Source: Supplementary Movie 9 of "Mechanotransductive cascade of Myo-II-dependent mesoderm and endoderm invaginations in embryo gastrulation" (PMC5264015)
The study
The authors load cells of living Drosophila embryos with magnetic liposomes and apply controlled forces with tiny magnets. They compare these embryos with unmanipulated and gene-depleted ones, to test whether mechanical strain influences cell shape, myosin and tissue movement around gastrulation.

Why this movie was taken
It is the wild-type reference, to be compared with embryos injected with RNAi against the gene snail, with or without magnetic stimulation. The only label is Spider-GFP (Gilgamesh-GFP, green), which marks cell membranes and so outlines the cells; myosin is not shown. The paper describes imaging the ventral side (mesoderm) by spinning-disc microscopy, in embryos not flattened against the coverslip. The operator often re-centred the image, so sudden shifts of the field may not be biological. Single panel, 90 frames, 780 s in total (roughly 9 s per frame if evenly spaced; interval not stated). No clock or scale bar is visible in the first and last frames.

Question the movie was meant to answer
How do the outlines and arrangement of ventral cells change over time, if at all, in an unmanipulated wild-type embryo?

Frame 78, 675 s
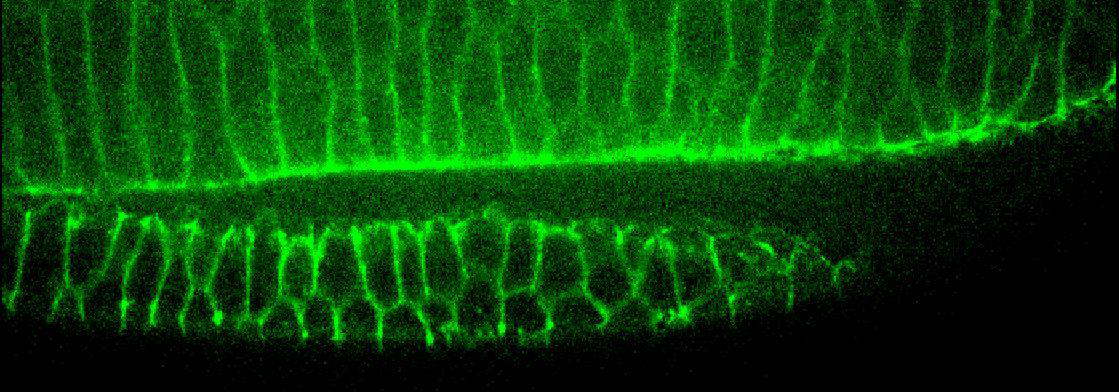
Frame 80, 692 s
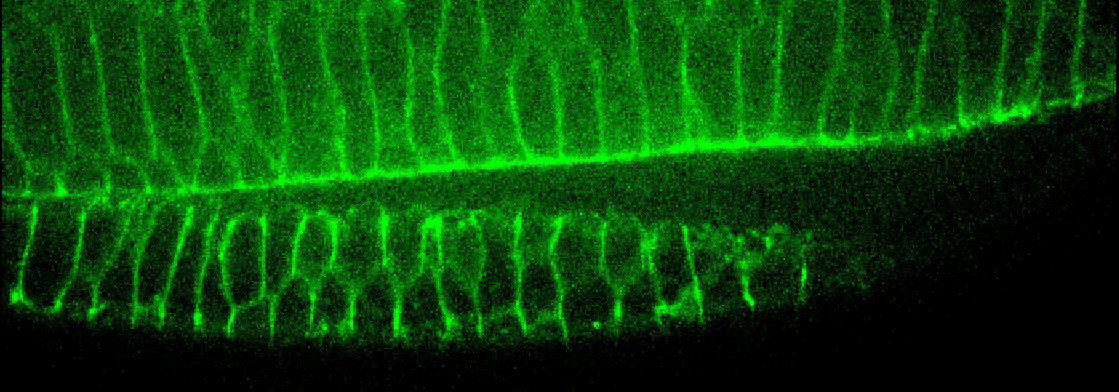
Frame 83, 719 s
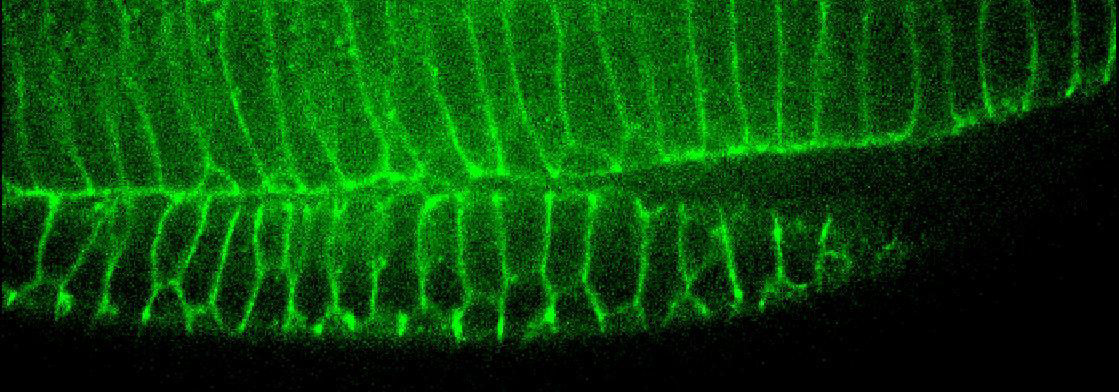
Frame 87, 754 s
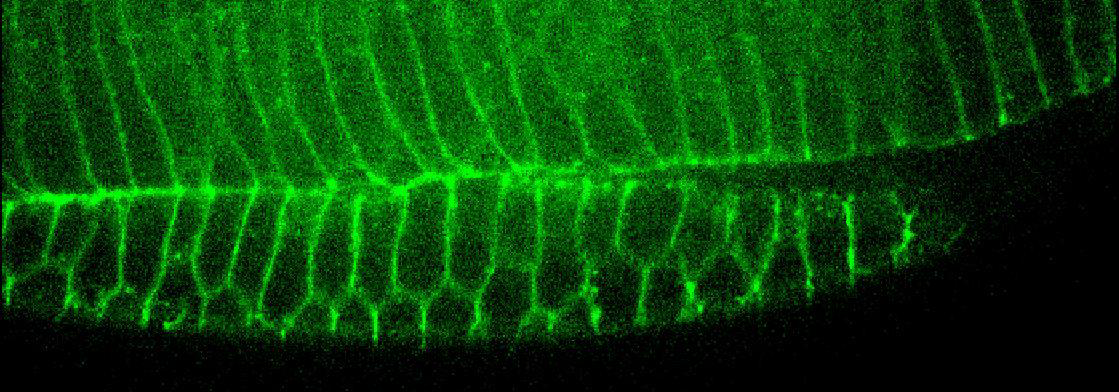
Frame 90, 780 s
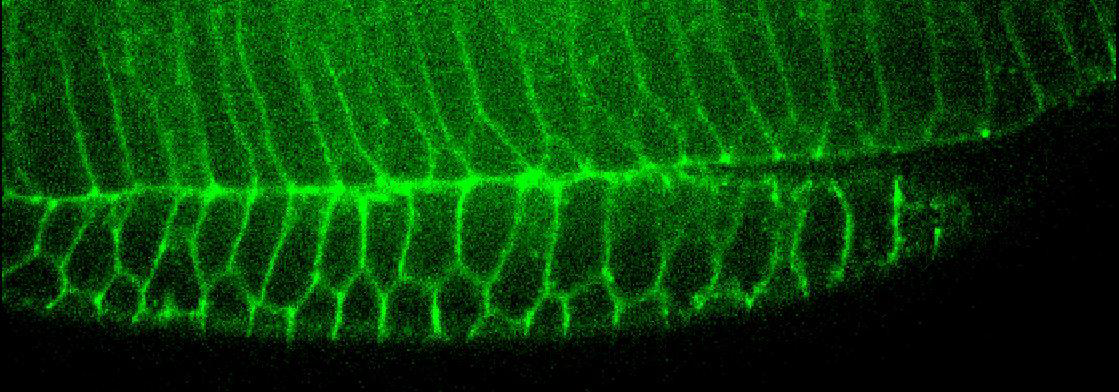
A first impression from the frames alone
Side walls of opposing flanks appear to meet end to end across the new seam. Seen: in the close-up at 754 s about four successive side walls of the inner flank reach the seam at nearly the same points as side walls of the outer flank. At 780 s some shared points are bright Spider-GFP nodes. At 710 to 719 s fewer walls coincide, and several are offset. Inference: once the flanks touch, cells may slide or adjust until vertices pair, as a closing sheet might if opposing junctions adhere at vertices. In other work, cell matching across a seam is known from dorsal closure; I do not know it for the ventral midline at this stage. Chance is a real alternative, since both flanks have similar wall spacing and few walls were judged by eye.

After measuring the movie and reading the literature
Five walls line up; whole seam does not
As the fly embryo's belly furrow closes, 5 of 11 tracked pairs of cell walls from its two sides end up lined up in one stretch, but along the whole seam the match is no better than luck, so one embryo cannot show whether cells pair up.

When the mesoderm folds in, its flanking cells, presumably mesectoderm, come together at the ventral midline. The first reader saw side walls of the two flanks meeting end to end and asked whether vertices pair after contact.

The tests this needs are a chance control, a fall of offset with time, a second embryo, and depth. The first two came out against pairing along the whole seam; the last two could not be run. Walls were located beside a traced seam in frames 82-90 and compared with shuffled, slid rows. Averaged over frames 87-90 the nearest offset was 11.9 px, exactly the chance value (p = 0.49). Uncurated detection at frame 90 agreed, and planted pairing was found in 40 of 40 trials. Over all 11 linked pairs the offset fell until frame 86 and then rose; at the end 5 of 11 were within 8 px.

Those five are neighbours, and form the part that is really there. One of five was within 8 px at frame 82 and all five were in frames 87-90, with mean offsets of 3-5 px against a wall spacing near 40 px. Allowing for having picked the best stretch, this is closer than chance at p = 0.028, a modest value after several statistics in one embryo.

The cause is untested. The outer flank moved 7-11 px further right than the inner flank in the three left windows, after which both moved nearly together. Sliding alone changes registry, but cannot shrink the spread of the five offsets from 13.9 to 4.4 px, and pairs 3-4 moved opposite to pairs 0-2. So either cells adjusted locally, or blurred wall ends in frames 83-85 exaggerate the early scatter. Bright nodes are expected where two walls and a bright seam overlap (inference) and do not show adhesion.

No other movie helps: of five opened, none has a resolvable closed seam. In the source paper, Fig. 4a stops with the furrow part open, Fig. 5a shows a closed midline only in myosin, and neither those nor Figs 1, 3, Supplementary Figs 3-4 or the text passages read treat wall pairing. The nearest opened work, on dorsal closure, finds imperfect cell matching and later remodelling of the straight seam into interlocked vertices.

I judge chance about 65%, local pairing about 25%, focus or projection about 10%. 'Not real' refers to a general pairing of the seam; the five-wall stretch stands as a weak lead. Longer z-stacks of several embryos with E-cadherin and sim reporters would decide.

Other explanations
1. Local pairing or adhesion in one early-closed stretch (about 25%). For: 5 of 5 pairs within 8 px for four frames; spread falls from 13.9 to 4.4 px, more than a rigid slide allows; flanks then co-move. The right part closed later and the movie ends at 780 s, so contact age is a possible reason for its mismatch. Against: 6 of 11 pairs remain unmatched; walls still further left, closed longer, are not clearly paired (x 20-130, automatic detection at frame 90: +15, -13, +11, -2 px, with blurred inner walls); one embryo, post hoc choice.
2. Focus or projection effect (about 10%). Walls lean and bend near the bright seam, so extrapolated ends carry error (jitter about 3 px), and refocusing may alter both rows. For: some tightening occurs while the region is blurred. Against: persistence over four frames. No z-stack exists to test it.
3. Left-right symmetry present before contact: not supported; frames 82-83 are at the null level (p = 0.66, 0.44).

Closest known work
Nearest opened: PMC6469929 (keyword passages), Drosophila dorsal closure. Same: two flanks meet and cell or segment matching across the seam is measured; straight en-face seams form. Differs: dorsal, segmented epidermis; cell-number matching is less than perfect, and after fusion the seam is remodelled into interlocked tricellular vertices, which is opposite to lasting end-to-end alignment. Left as new if real: end-to-end wall registry at the ventral seam within about a minute of contact, counted here in 5 of 11 pairs of one embryo and not established.
PMC4846315 (keyword passages): lateral sheets move to the ventral midline, sometimes by unequal amounts, and are mechanically coupled; no wall pairing in the passages read.
PMC11081494 (keyword passages): ectoderm stretched and reoriented perpendicular to the midline by mesoderm pull; mesectoderm excluded from analysis.
PMC2736940 (not opened; abstract): midline precursors form from two rows of mesectodermal cells.

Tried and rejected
Pure sliding as the full account, stated in my first draft, is withdrawn: it cannot reduce the spread of offsets. Automatic detection without curation gave spurious and doubled peaks in the open lumen but the same seam-wide result. Curated tracks suggested that pairs at x > 480 px un-match after contact (about -8 to about -30 px); strip correlation found no differential motion there (40 against 42 px), so some links may be wrong and I make no claim of un-matching. Five other movies were opened and none could serve as a second seam.

